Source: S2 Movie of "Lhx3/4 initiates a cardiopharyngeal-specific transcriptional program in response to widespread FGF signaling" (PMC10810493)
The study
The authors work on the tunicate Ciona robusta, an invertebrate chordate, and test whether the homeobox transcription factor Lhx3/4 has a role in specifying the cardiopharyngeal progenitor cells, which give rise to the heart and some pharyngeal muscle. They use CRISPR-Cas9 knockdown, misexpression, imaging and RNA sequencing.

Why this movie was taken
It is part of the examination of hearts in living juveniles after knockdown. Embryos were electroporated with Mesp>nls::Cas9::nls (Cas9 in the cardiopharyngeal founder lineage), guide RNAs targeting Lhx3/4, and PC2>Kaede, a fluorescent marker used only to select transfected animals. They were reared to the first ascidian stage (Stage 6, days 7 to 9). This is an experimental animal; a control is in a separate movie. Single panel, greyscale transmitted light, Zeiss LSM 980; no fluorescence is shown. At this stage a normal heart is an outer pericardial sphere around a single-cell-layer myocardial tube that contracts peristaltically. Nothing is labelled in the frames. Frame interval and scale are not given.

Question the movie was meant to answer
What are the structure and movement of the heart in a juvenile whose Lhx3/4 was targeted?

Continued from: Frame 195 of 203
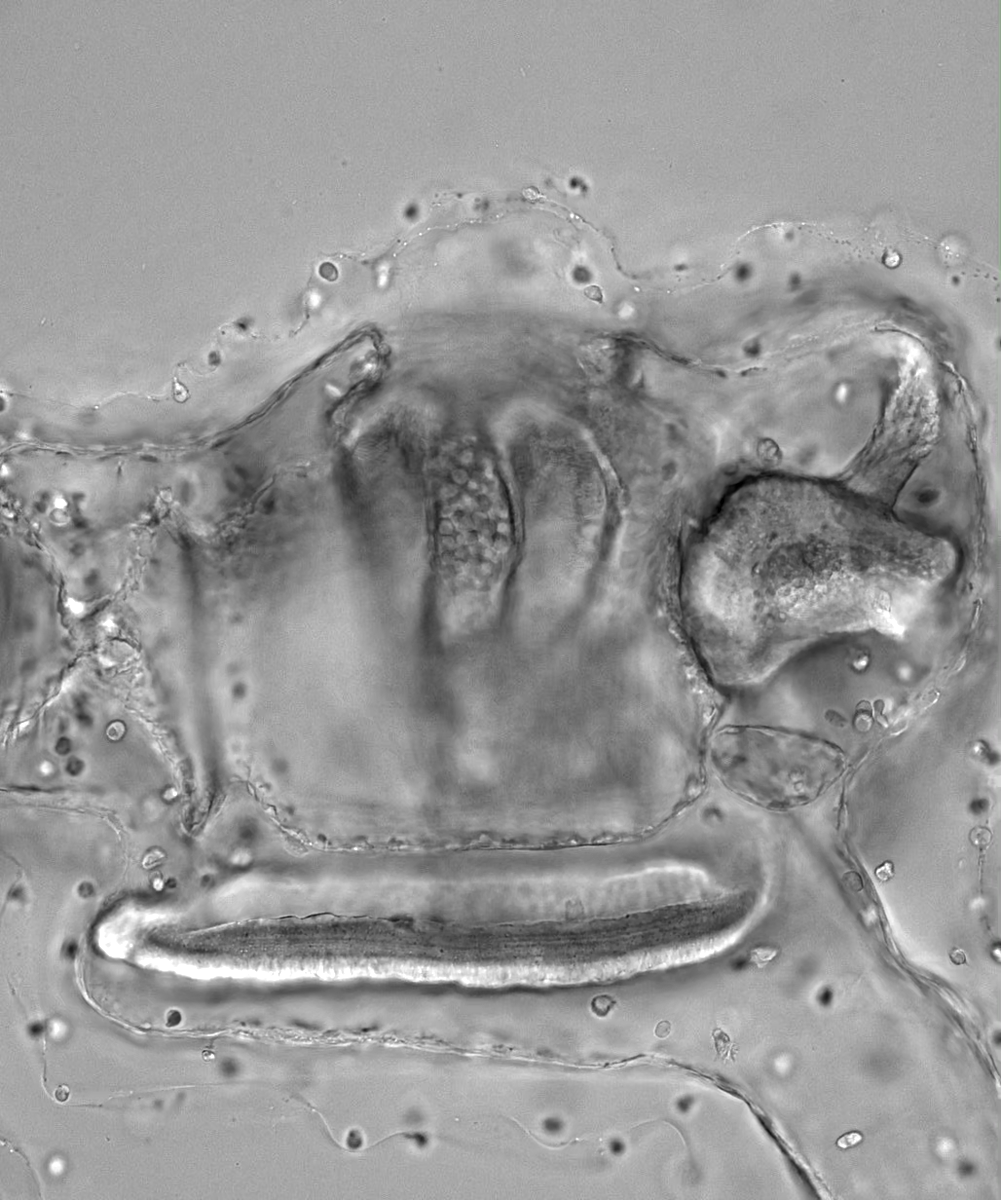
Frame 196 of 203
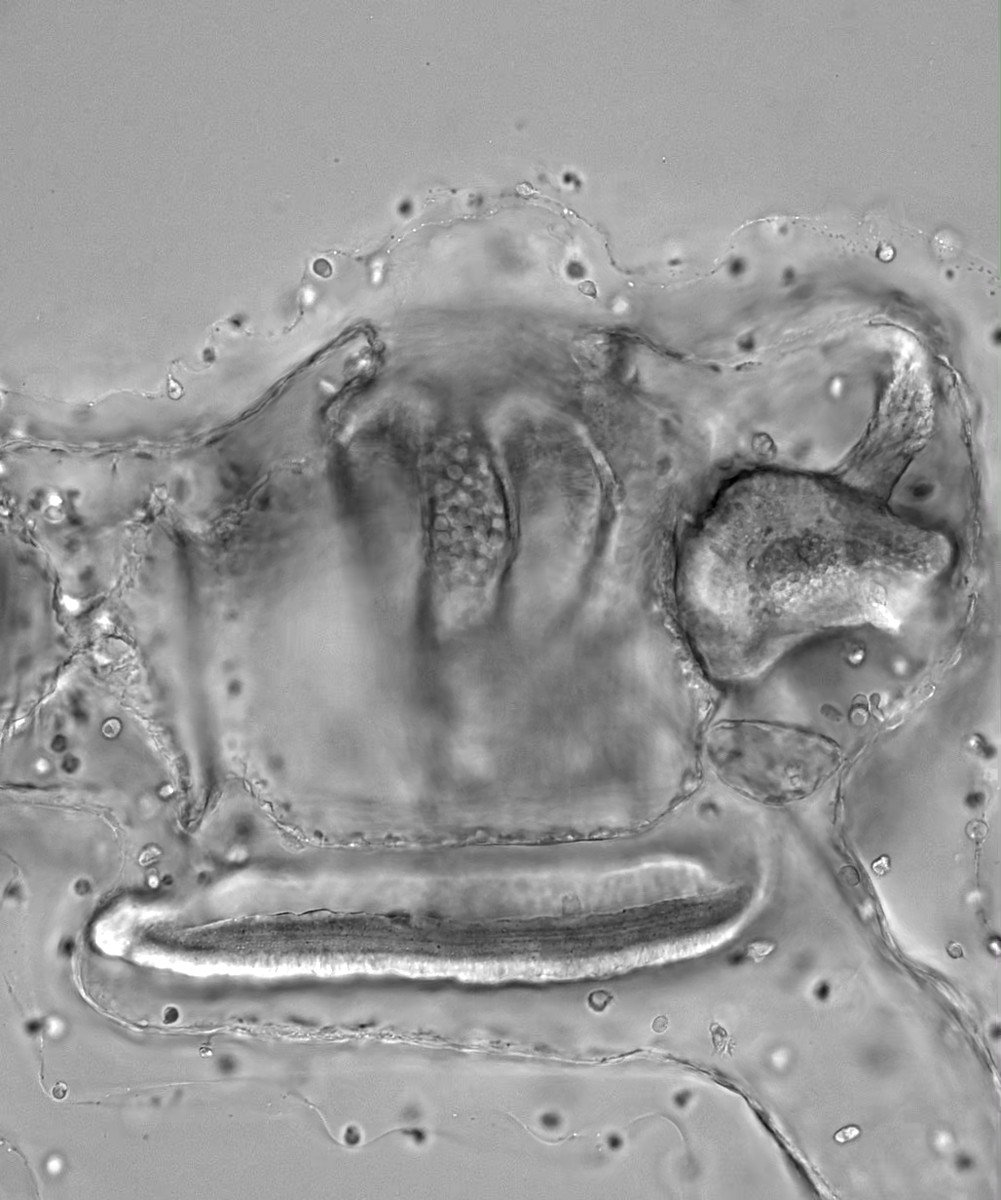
The juvenile's heart sac stays quiet across this single step, and the rest of the animal only drifts as one piece. Stomach, endostyle, body wall and presumed pericardium all shift by nearly the same small amount, so neither siphon nor body-wall muscle appears to pull.

The presumed pericardium keeps its length, depth and closed rim. The clearest rounded body near its posterior end and the dark patches near its anterior end hold their places relative to that rim, which again suggests contents tethered in place, not a contracting tube. The grouped blood cells ventral to the stomach and the cell beside the stalk wall also keep their spacing. One blurred spot, probably a blood cell, becomes visible next to the bright cell under the stomach; it may have drifted in or changed depth, so it is weak evidence for flow. This fits weak or absent pumping, but one step could fall between beats.

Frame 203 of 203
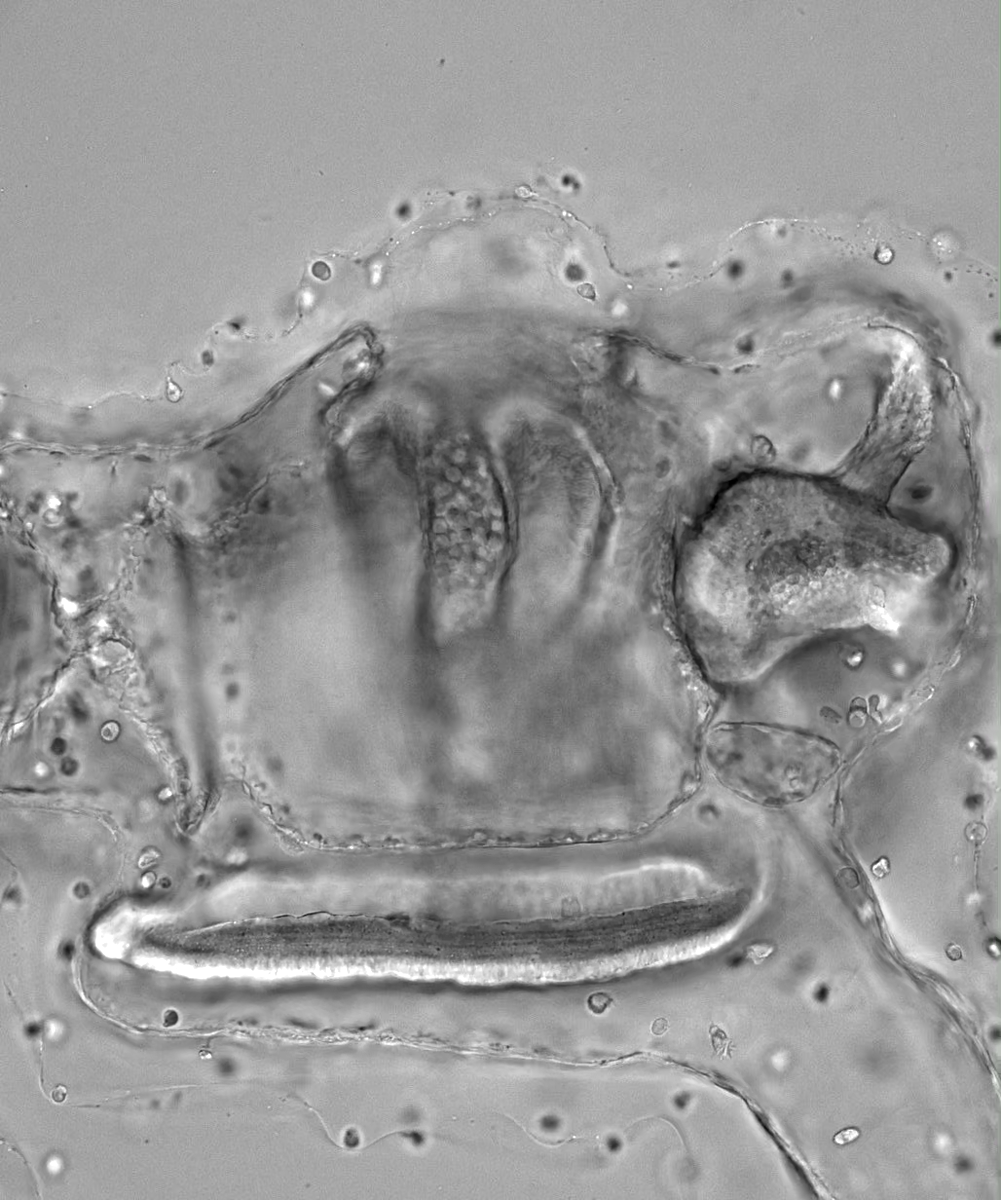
The juvenile ends the recording at rest, with its heart sac still showing no coordinated beat. Gut, endostyle, pharyngeal wall and siphon base hold their shapes apart from a slight shared drift, so siphon and body-wall muscles are probably quiet. The rim of the posterior gill slit again carries fine, changing texture, consistent with beating cilia.

The presumed pericardium keeps its size and closed rim. Its patches and rounded bodies keep their layout, with no travelling constriction or resolved myocardial tube. Ventral to the stomach, the small blood cells tilt or shift slightly within their group, while a pale, blurred cell comes into view just dorsal to the anterior endostyle and stays there. Crawling, slow local flow or a change of depth could explain both.

Taken together, the movie fits a heart with an outer sac but a disorganised or missing myocardial tube and little or no pumping, as Lhx3/4 loss in the founder lineage might produce. In this study's control movie, a sac in the same place holds a clear inner tube that contracts repeatedly within a similar number of frames and jostles the blood cells behind it. A single pair of animals, one optical plane, unstated frame intervals and possible mosaicism still leave the cause unproven.

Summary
A normal juvenile Ciona heart pushes blood by peristaltic waves along a myocardial tube inside the pericardium, while gill-slit cilia drive feeding water and muscles move siphon and body. Times are frame numbers, because the interval is unknown. In this Lhx3/4-targeted animal, pharynx, endostyle and gut are well formed. The presumed heart, between stomach and posterior endostyle, is a closed oval sac that keeps its size and rim from frame 1 to 203. Its strands and rounded bodies keep the same layout, and no constriction crosses it.

Other systems stay active. The body and oral siphon relax from frame 1 to about 14 and rest until 133. A sudden withdrawal at 134 turns the body 7 to 8 degrees and narrows the siphon base, which recovers by 142. A second squeeze at 143–144 narrows the base to about 70 per cent of its resting width; it stays tight to 160 and relaxes by 192. Cilia of the posterior gill slit stop abruptly at about 11, 51 and 161 and recover over some 10 to 25 frames, while the anterior slit keeps beating. Blood cells move mainly around the siphon as it changes shape.

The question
The movie answers largely. Frames 1, 67, 133 and 203 show a smooth, closed outer sac, probably pericardium, containing irregular cell-like material and no recognisable myocardial tube. Outside the whole-body movements, the sac's contents change no more than the resting stomach or stalk, so neither peristalsis nor twitching is detectable. At 134 and 143 the view changes because the body tilts; the earlier pattern is back by 142. In the study's control movie, a clear tube inside a rounder sac beats near frames 4, 30, 80 and 126 and more often after 170, each beat altering the sac for several frames. No comparable beat appears here in 203 frames. This fits failed or disorganised myocardium after Lhx3/4 targeting. One plane could still miss a tube, a beat during a body jolt could be hidden, frame intervals may differ, and mosaicism is unknown; cause needs replicates.

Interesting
Most blood cells in the stalk stay put. An elongated cell in the stalk and a textured cell below the posterior endostyle keep their places in frames 1, 67, 133, 160 and 203. They may be anchored, or circulation may be nearly absent. In the control, cells behind the heart shift with beats, though many others there also stay. I am confident they persist, less of the reason. Tracking cells or injected beads against controls would test this.

Siphon movements may move blood without a heart. With the siphon tightest (144–151), cells line the dorsal edge of the anterior endostyle; when its muscle bands show again (154–155, 161), cells crowd the siphon base. At rest (14–133) they barely move. My confidence is fairly high; simultaneous fast imaging of siphon and cells, with muscle relaxant, could test it.

Gill-slit cilia stop and restart although the heart looks quiet, and one slit does so while its neighbour keeps beating. The stop at 51 comes with the siphon at rest, and neither withdrawal brings a lasting stop, so control looks local and not simply part of the withdrawal. Confidence is moderate, because only two slits are in view. High-speed imaging with beads in the feeding current, and blocking nerve signals, would test this.

